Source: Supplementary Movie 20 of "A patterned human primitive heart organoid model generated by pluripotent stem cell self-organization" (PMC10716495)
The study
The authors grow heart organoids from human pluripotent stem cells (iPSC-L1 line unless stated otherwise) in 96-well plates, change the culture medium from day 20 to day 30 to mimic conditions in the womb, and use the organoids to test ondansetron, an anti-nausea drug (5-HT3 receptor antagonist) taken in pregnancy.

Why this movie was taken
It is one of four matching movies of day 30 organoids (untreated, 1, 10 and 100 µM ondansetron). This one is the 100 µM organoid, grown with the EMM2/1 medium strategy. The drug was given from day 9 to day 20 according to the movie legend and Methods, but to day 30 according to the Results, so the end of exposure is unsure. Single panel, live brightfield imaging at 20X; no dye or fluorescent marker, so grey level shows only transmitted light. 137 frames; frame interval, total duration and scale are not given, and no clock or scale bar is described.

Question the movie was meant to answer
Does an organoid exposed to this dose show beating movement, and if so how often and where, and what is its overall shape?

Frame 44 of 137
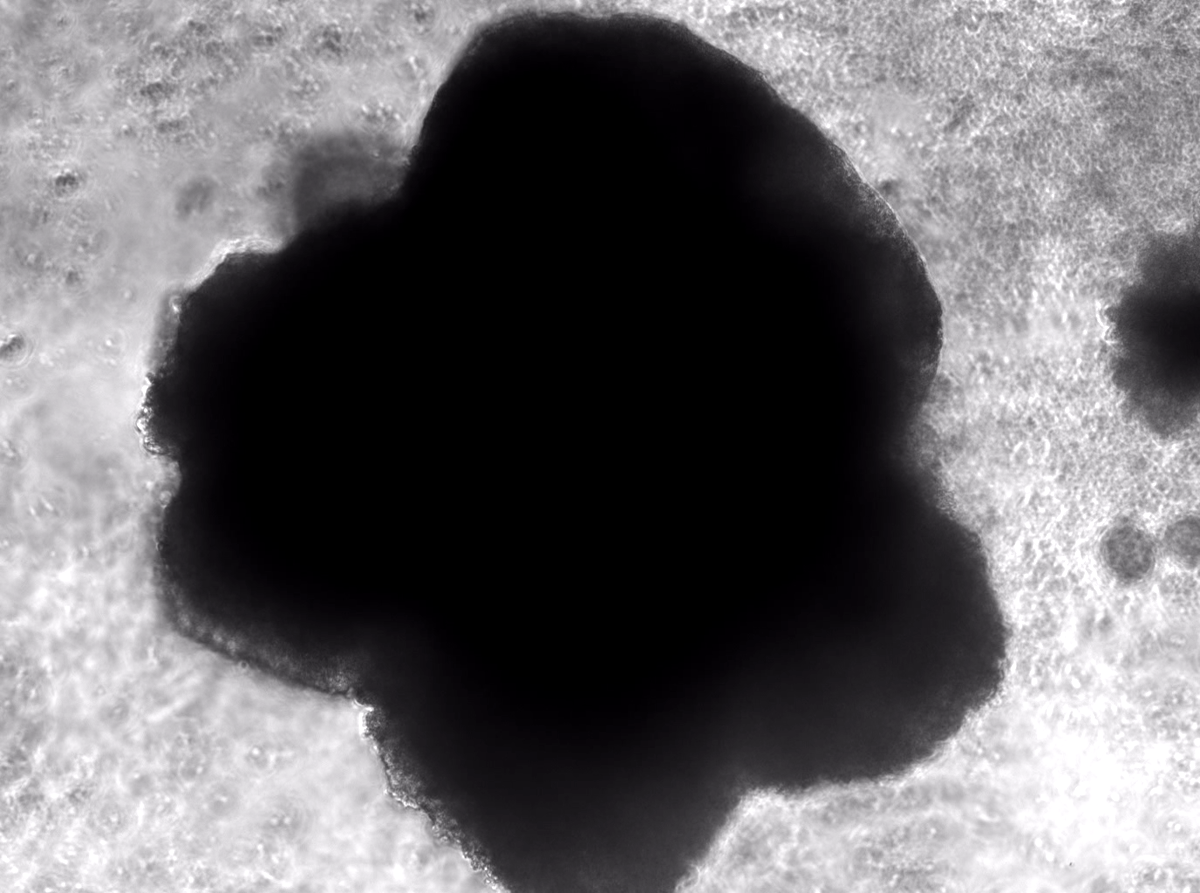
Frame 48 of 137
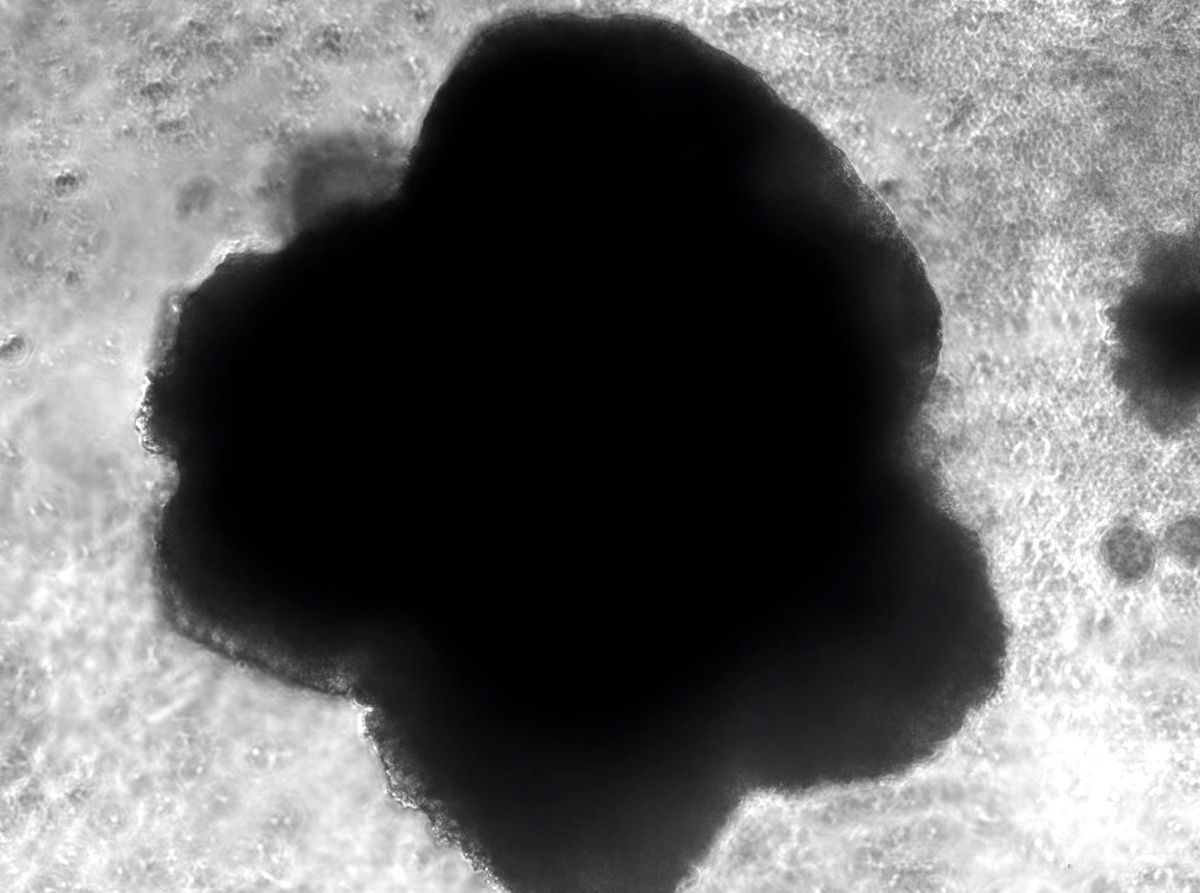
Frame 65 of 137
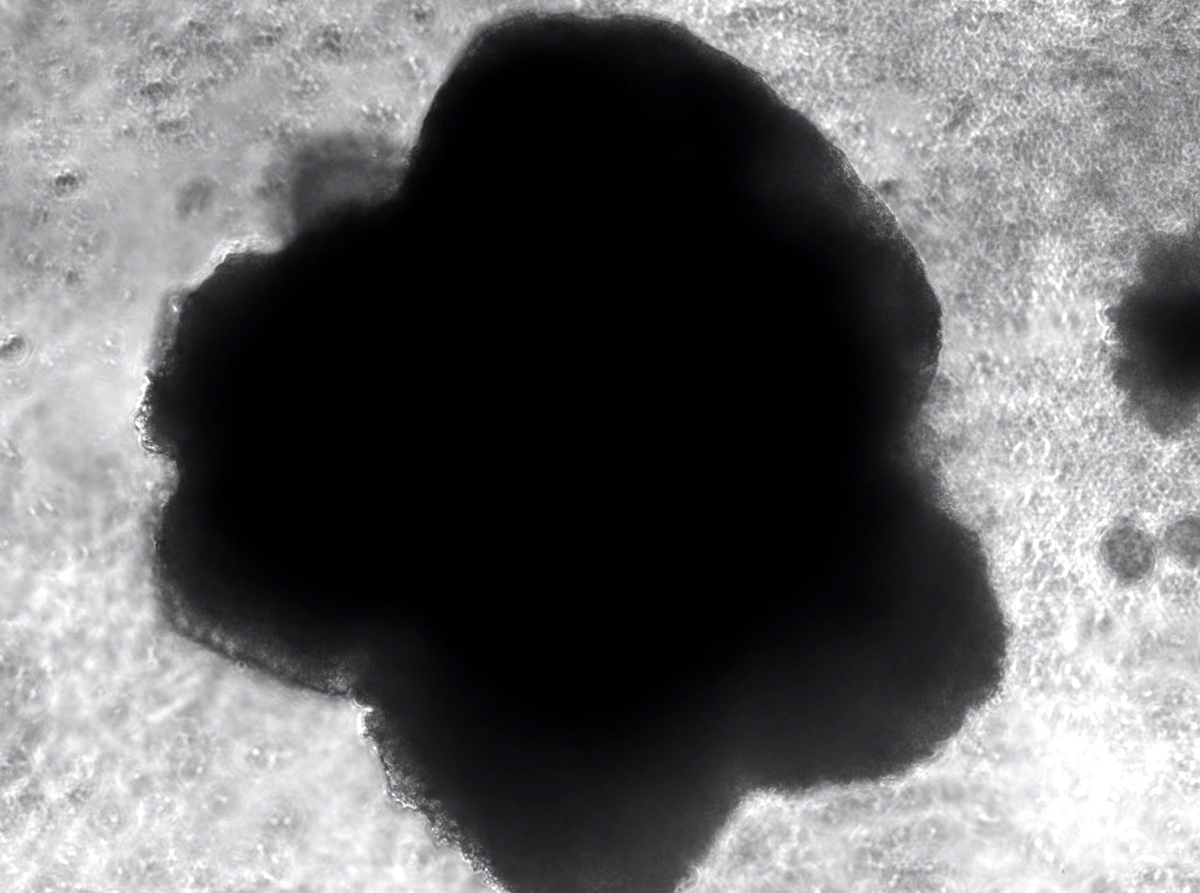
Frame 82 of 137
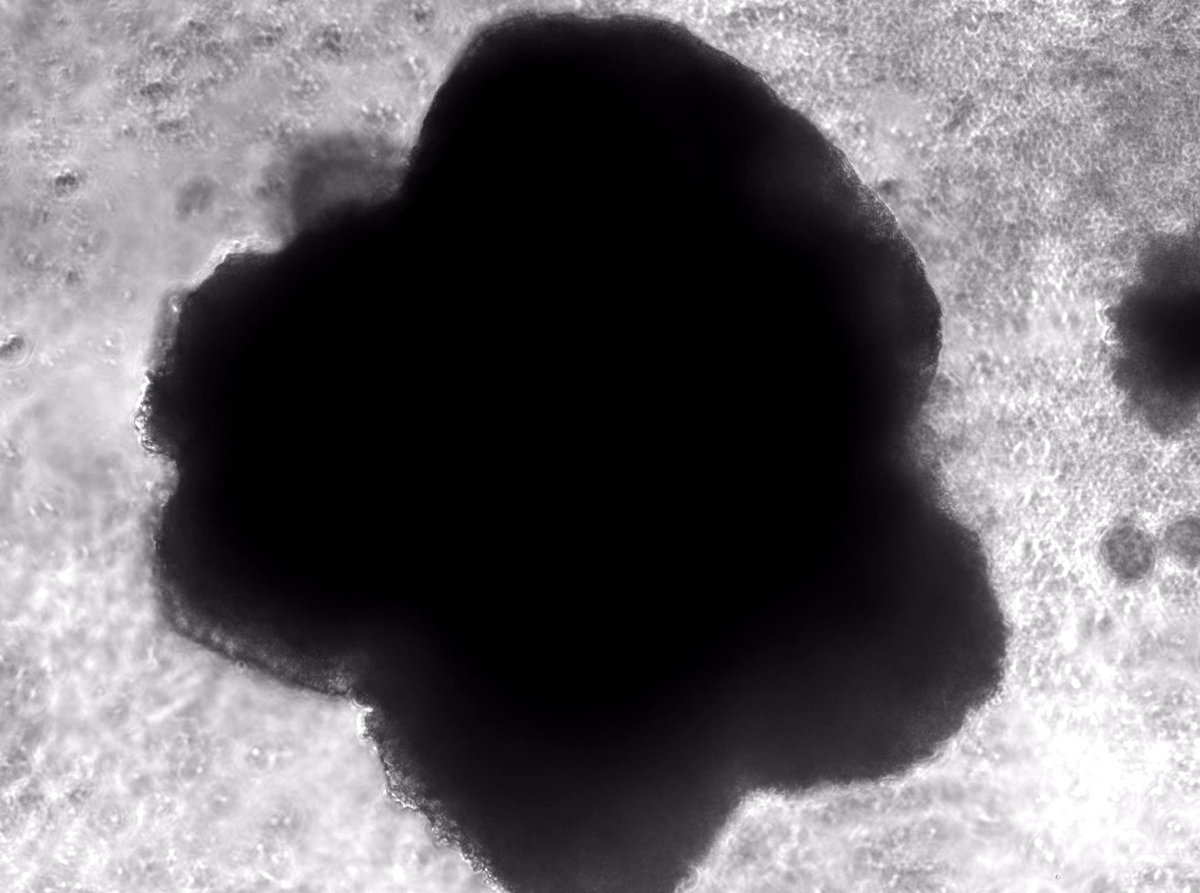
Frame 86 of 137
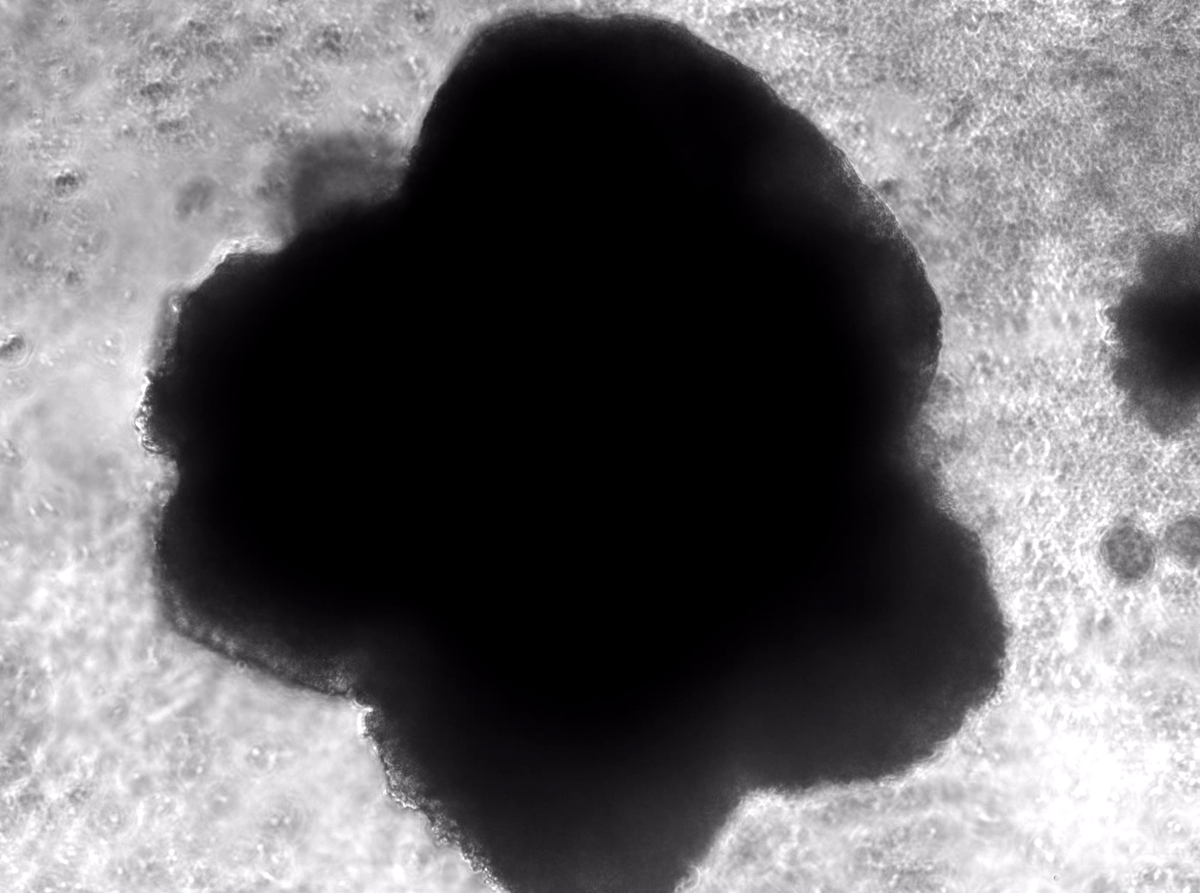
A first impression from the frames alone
The translucent lobe has a shorter contraction cycle than the rest of the organoid, not just an earlier one. Seen: at the beats peaking at frames 44, 87 and 131 this lobe starts less than one frame ahead, yet is nearly back at rest about two frames after the peak, while the other flanks still have a third to a half of their excursion left. Inference: a pure activation delay would shift onset and recovery by the same amount, but here the recovery gap is larger than the onset gap. Established: atrial-like and nodal-like cardiomyocytes have shorter action potentials and twitches than ventricular-like ones. The lobe could therefore be a region of different identity that also leads the beat, as atrial tissue leads ventricular tissue. A thin lobe with faster elastic recoil, or one pushed back by late-contracting muscle, would look similar.

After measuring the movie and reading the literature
Early, brief movement in one heart-organoid lobe
In one drug-treated heart organoid, the tip of one lobe starts each beat slightly early and returns sooner than the flanks in three of three beats, but whether its muscle really twitches for less time, or it is pushed back by the rest of the organoid, cannot be told from this film.

Two tests that the claim needs cannot be run on this film: regional calcium or voltage, and staining of the same organoid. The model test that could be run came out against the neat explanation I first preferred.

What is seen is firm but narrow. In 3 of 3 usable beats of one organoid, the tip of the lower-right lobe starts 0.2-0.4 frame before the left flank and is down to 9-18% of its excursion two frames after the peak, when the left flank, studded flank and top keep 46-73%. Background is still, so this is movement of tissue. It is the tip, not the whole lobe: the raw lower edge returns slowly.

Why it returns early is open. An edge can move because the tissue under it shortens or because something else carries it. The top and right of the organoid shift away from the lobe tip at each beat and return slowly. Removing this lengthens the tip twitch from 2.0-2.2 to 2.5-3.2 frames, so carrying explains part. It does not explain all: the tip stays shorter than the left flank in 5 of 6 reference frames and than the studded flank in 6 of 6. The local outline area, which in-plane rigid motion cannot change, contracts early and briefly at the tip (1.8-2.1 frames) and then overshoots in 3 of 3 beats. That reversal suggests early shortening followed by stretch from the later body, which is inference. A model built from ordinary-length twitches looked good in sample (0.92) but predicted held-out beats worse (0.68) than pure delay (0.77); giving the twitch a free length did best (0.83) with unstable values. With two frames per twitch and three beats, delay, duration and coupling cannot be separated.

Two measurements count against anything special in this lobe. The lower-left flank is as brief after the same corrections, and 3 of 3 sibling organoids have wide regional spread, uncorrected.

For identity, the paper's Fig 8 shows MYL2 area falling steeply at this dose with MYL7 kept, so a ventricular main body cannot be assumed; Fig 6 shows that untreated organoids do form separate atrial and ventricular regions. The paper reports no regional motion in what I read, and a force claim was withdrawn in review. Faster atrial-like than standard tissue is known (PMC6294072).

Conclusion: observation confirmed; shorter muscle cycle undecided; atrial- or nodal-like identity untested.

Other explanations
(1) Intrinsically shorter twitch, whatever the cell identity (about 20%; atrial- or nodal-like identity specifically about 10%). For: pure delay fits poorly (0.77), brief tip area change, residual in 5 of 6 references. Against: the best in-sample shortened fit is also poor (0.80) and shortening does not beat pure delay on held-out beats (0.76 vs 0.77); reversal of area is not a simple short twitch; lower-left flank is as brief without being the named lobe; lobe tip-to-base length has width 4.5 frames. Identity is untested; paper-level context is against a ventricular body, since MYL2+ area at 100 uM is about 0.2 of untreated with MYL7 retained (Fig 8), though other organoids. (2) Pure earlier activation (about 10%): real lead in 3 of 3 beats, but not sufficient (0.77). (3) Thin-lobe elastic recoil or out-of-plane tilt (about 20%): not separable; area test does not remove tilt. (4) Compression or drift: rejected, background still, 3 of 3 beats agree.

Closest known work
Nearest opened: PMC6294072: atrial-like engineered heart tissue contracts and relaxes faster (time to peak 80 and relaxation 117 ms at 3 Hz; comparator peak 110 ms). Same principle; differs in using separate, marked tissues. PMC13492994 (opened): metrics for regional asynchrony and heterogeneity of brightfield contraction in microbundles; same kind of measurement, different tissue. PMC7471119 (opened): mouse heart organoids with atrium- and ventricle-like parts and motion vectors; no regional twitch comparison in the passages read. Not opened, search summaries only: PMC10650485 (guinea pig atrium shorter contraction than ventricle), PMC10965069, PMC11035500. Left as new: only a description of uneven timing in one lobe of one ondansetron-treated organoid.

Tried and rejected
My first conclusion, that two ordinary twitches of opposite sign explain the tip, failed prediction of the held-out beat (0.68) and is withdrawn as a sufficient account. My earlier statement that the corrected tip matches the left flank for several references was too strong: it does so for 1 of 6. The slow lower edge is not solid evidence against a brief lobe: after subtracting top or right motion it falls to 2.4-2.9 frames, though it stays 3.2-3.6 with the bottom or all-edge reference. Interior grey level: beats visible in other regions but lost in compression flicker in the lobe. Lobe base width: 0.07 px, too small. Frames were not converted to seconds. Calcium movies not opened (other organoids, 100X).

